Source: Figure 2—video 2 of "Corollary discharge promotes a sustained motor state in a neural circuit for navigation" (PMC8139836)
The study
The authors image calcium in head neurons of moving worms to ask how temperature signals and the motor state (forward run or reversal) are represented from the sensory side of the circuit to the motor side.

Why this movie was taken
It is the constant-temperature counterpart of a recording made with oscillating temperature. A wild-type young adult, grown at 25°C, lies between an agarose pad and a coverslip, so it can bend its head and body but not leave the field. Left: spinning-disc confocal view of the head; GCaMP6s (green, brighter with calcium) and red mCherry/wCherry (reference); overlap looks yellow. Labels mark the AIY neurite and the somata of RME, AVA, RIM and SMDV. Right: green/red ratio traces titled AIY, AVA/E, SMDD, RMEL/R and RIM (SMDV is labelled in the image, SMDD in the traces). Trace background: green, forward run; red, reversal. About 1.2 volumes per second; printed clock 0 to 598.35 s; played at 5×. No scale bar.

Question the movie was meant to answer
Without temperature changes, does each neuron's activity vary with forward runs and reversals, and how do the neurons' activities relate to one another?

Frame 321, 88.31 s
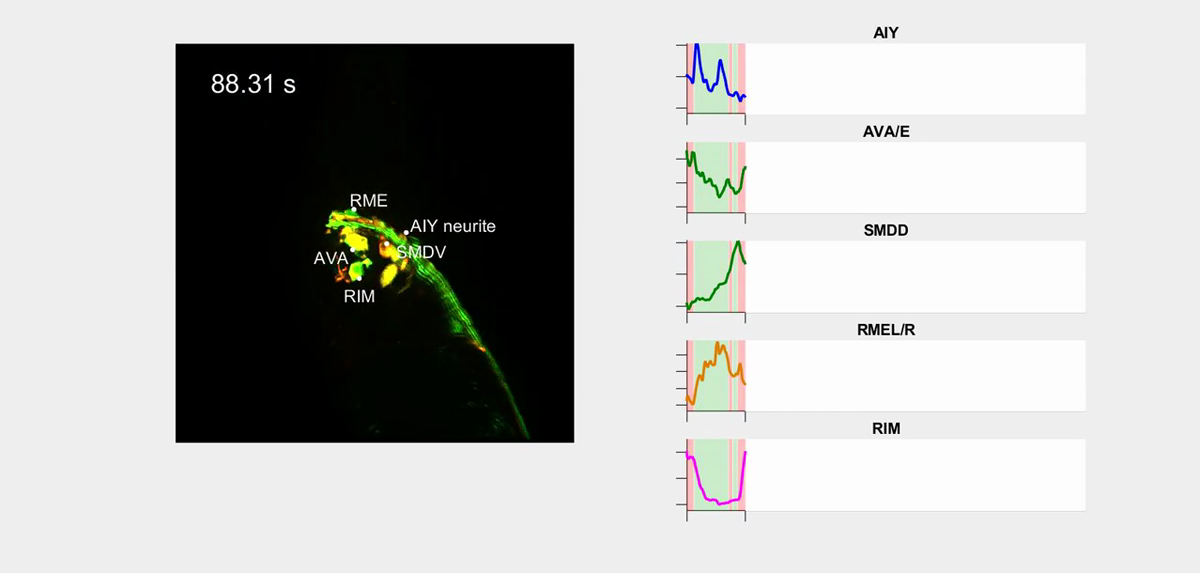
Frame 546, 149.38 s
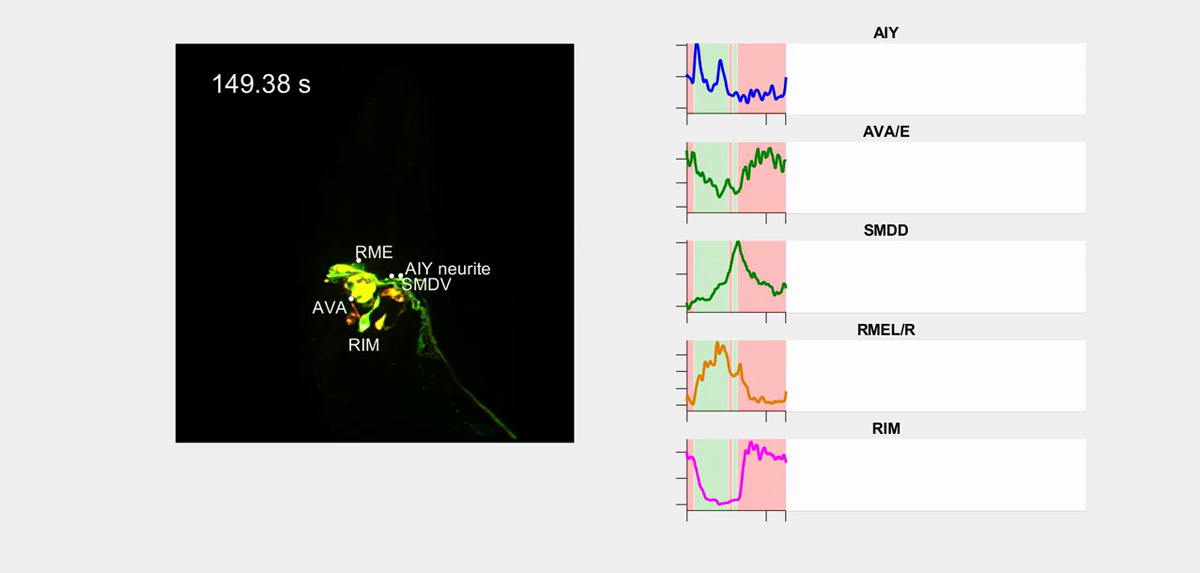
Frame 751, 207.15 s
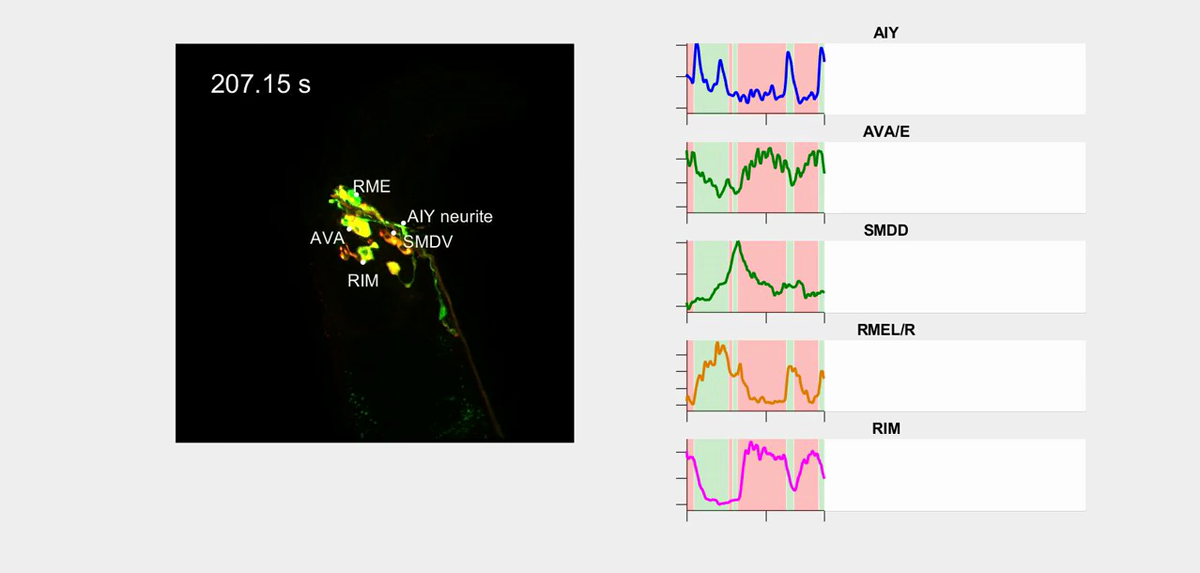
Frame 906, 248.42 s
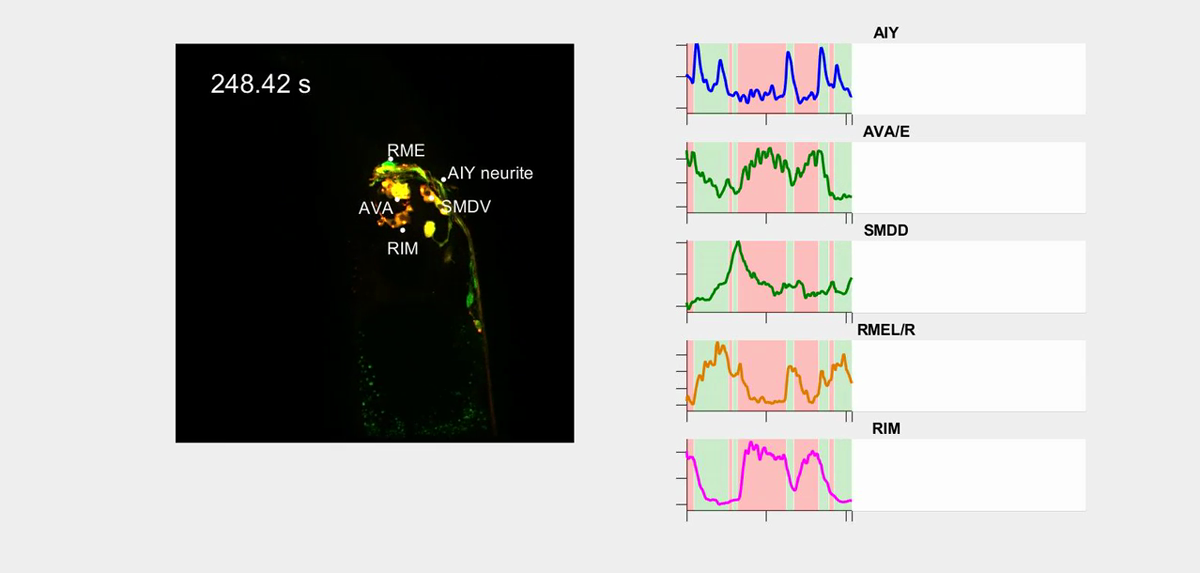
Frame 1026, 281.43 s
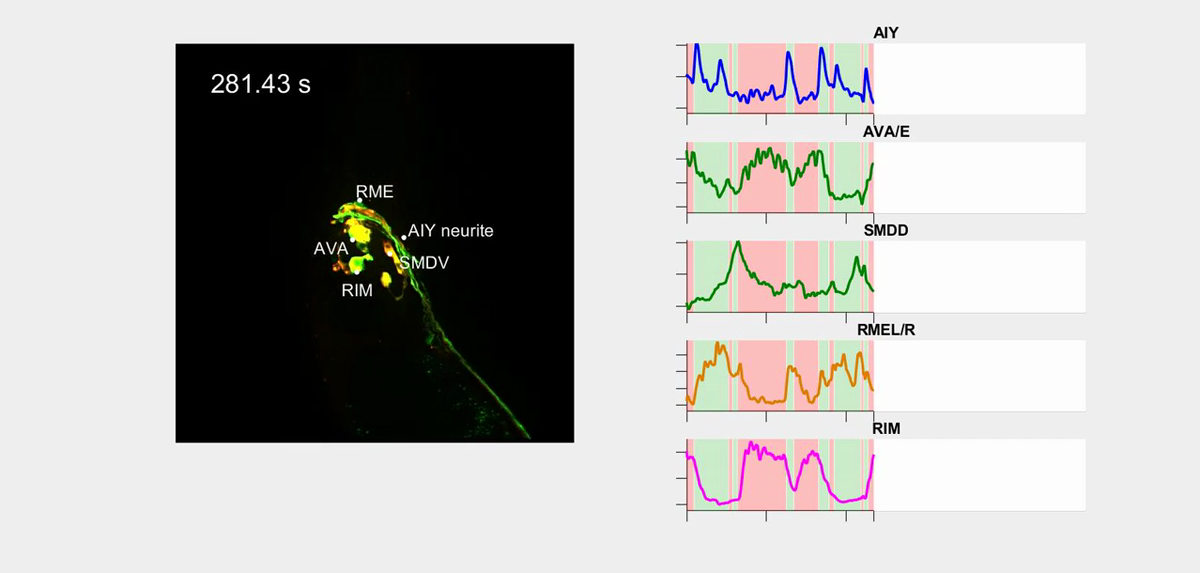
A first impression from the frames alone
Some brief 'reversals' and axial head jerks may be body contractions of the defecation rhythm, not command-driven reversals. Seen: brief reversals near 66, 216, 264 and 542 s bring no RIM rise. Sharp head retractions near 347, 438 and 541 s go along the body axis, and at 541 s the anterior gut granules shift rearward with the neurons. Together these events fall roughly on a 42-52 s grid with skipped cycles (66, 216, 264, 347, 438, 541 s). Diffuse gut signal in the GCaMP channel is visible near several events (68.5, 222, 341-343, 540.6 s) and near a predicted empty slot (about 393 s). Known: the worm's defecation motor program repeats about every 45-50 s on food, is paced by intestinal calcium, and includes body contractions that pull the head and gut contents along the axis. Inference: a contraction could be scored as backward movement or trigger a withdrawal, which would explain movement without RIM. Weaknesses: the grid was fitted afterwards and allows skipped cycles; sustained reversals follow the 347 s jerk; 438 s falls inside a reversal; and food is probably absent, which may weaken the program.

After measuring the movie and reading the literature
Gut flashes sometimes come before head withdrawals
In a recording meant for head neurons, the front of the worm's gut also flashes, probably with calcium, about every 30 to 40 seconds; the three fastest backward jerks of the head each follow a flash within about 8 seconds, but 10 of 13 strong flashes bring no such jerk, there is no steady 45-second rhythm, and cause was not tested.

The first reader proposed that some brief reversals and head jerks are contractions of the defecation rhythm. The decisive tests cannot be run on this movie: the tail is out of view, my two attempts at body shortening failed, and no defecation mutant was filmed. What follows concerns timing in one animal.

The three jerks, near 346, 437 and 541 s, are far faster than any other movement. Three of the four brief reversals lack a RIM rise, and AVA/E falls in them; the fourth, at 263 s, runs into a long reversal with AVA/E rising. The 42-52 s grid is no better than random times allow (p = 0.18).

The faint gut glow is real and sharper than described. The anterior gut produces discrete flashes that fill cell-shaped areas for a few seconds: 20 by eye, 13 at a strict automatic threshold. Green rose in 10 of 11 flashes measured; red stayed flat or fell in six but rose in five. The strain carries a green-only AIY reporter, and I infer stray gut expression reporting intestinal calcium. The flashes are irregular and I cannot call them a normal defecation clock. The direction of spread is mostly below the sampling limit.

Do flashes and movement go together? All three jerks begin 3-7 s after a flash, and five to seven of nine retractions picked by rule start within 10 s after one (p = 0.003-0.025, depending on the flash list). Seven to ten of twelve reversal onsets lie within 7 s (p about 0.01). Against this, a 5 s window leaves one jerk of three, a 10 s window removes the reversal effect, only four of twelve reversals follow a flash rather than surround it, and the brief RIM-silent reversals, the core of the proposal, show no significant association. Ten of thirteen strong flashes bring no jerk. In the other wild-type movie a flash is clear but the largest movement comes before it. Loose coupling is plausible; causation and contraction are untested, and movement revealing the flash remains open.

The paper's text passages and the seven figures I opened for this experiment and its relatives show no gut signal; its axial-velocity scoring could not separate a pull from a reversal. The nearest published result already couples brief, intestine-instructed backward movement to defecation without strict need for AVA/AVE output. What is left is a side view of gut flashes beside AVA/E and RIM, in one worm: a possible new case of a known coupling, unproven.

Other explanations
1. Ordinary withdrawals under the coverslip, falling near frequent flashes by chance (35-45%). For: with 20 flashes a 10 s window catches about 1 jerk in 3; 0-5 s gives 1 of 3; retractions starting at 195.9 and 311.4 s have no flash in the preceding 10 s; the 345 s jerk opens a long reversal in which RIM rises; the 437 s jerk ends one with RIM already high. Against: the 7-10 s tests in a check, and AVA/E does not rise before the 345 and 541 s jerks.
2. Local anterior contraction (about 20%). Gut against neuron shift 67/72 px (437 s), 87/98 (540 s), 91/74 (346 s): mostly common translation, but match correlations are 0.16-0.29 at the jerks, so shortening is unresolved.
3. Movement, depth or pressure causes or reveals the flash (about 20%). For: at 64.7, 215.3 and 263.4 s shading begins 1-5 s BEFORE the flash; reversal onsets cluster around flashes rather than after them (4 of 12 after); red also rises in 5 of 11. Against: flashes at 243 and 501 s fill cells with little concurrent jerk.
4. Laser or display artefact (under 5%): confined to gut.
5. RIM silence from slow RIM calcium or annotation of 3-6 s events at about 1.5 s reading resolution (about 25%).

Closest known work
Nearest: PMC4657007 (opened, passages): brief backward movement coupled to the defecation cycle, intestine-instructed, AVA/AVE exocytosis not strictly required. Same: backward movement timed with gut signalling without a clear command-neuron need. Differs: mainly L4 larvae in food, thousands of cycles, body length measured, period 50-60 s. Left as new: only a simultaneous view of anterior-gut flashes with AVA/E and RIM calcium in one animal in buffer, irregular in timing.
PMC9120479 (opened, passages): gut and AVL/DVB calcium in free-moving worms, cycle about 45 s, aBoc about 3 s after the wave. Differs: regular, contractions seen; two of three jerks here lag 6-7 s, longer than that.
PMC12507281 (opened, passages): nicotine couples reversals to defecation through touch neurons and AVA. Differs: AVA/E falls at 541 s here.
PMC9374441 (opened, passages): the wave starts posteriorly. Differs: two flashes here clearly enter from the front.

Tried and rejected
Grid periodicity: no support. Neuron-to-cord-cell length: tracker hopped, discarded. Gut-patch matching: too weak at jerks. First flash metric contaminated by the bright cord at 80-200 s. Flash-triggered averages: AVA/E, RIM, RME and velocity show no change after flashes; SMDD nominal p 0.03-0.06 at most lags; AIY higher 9-15 s before flashes (below 1 in 400 at -15 and -12 s), p = 0.012 with the eye list but 0.16 and 0.22 with automatic lists, so dropped. Claim in my earlier draft that several flashes run front to back, including 243 s, withdrawn: 243 s lights a rear patch first. Claim that retractions at 150, 199 and 313 s all lack a prior flash corrected: the first starts 8.8 s after one.

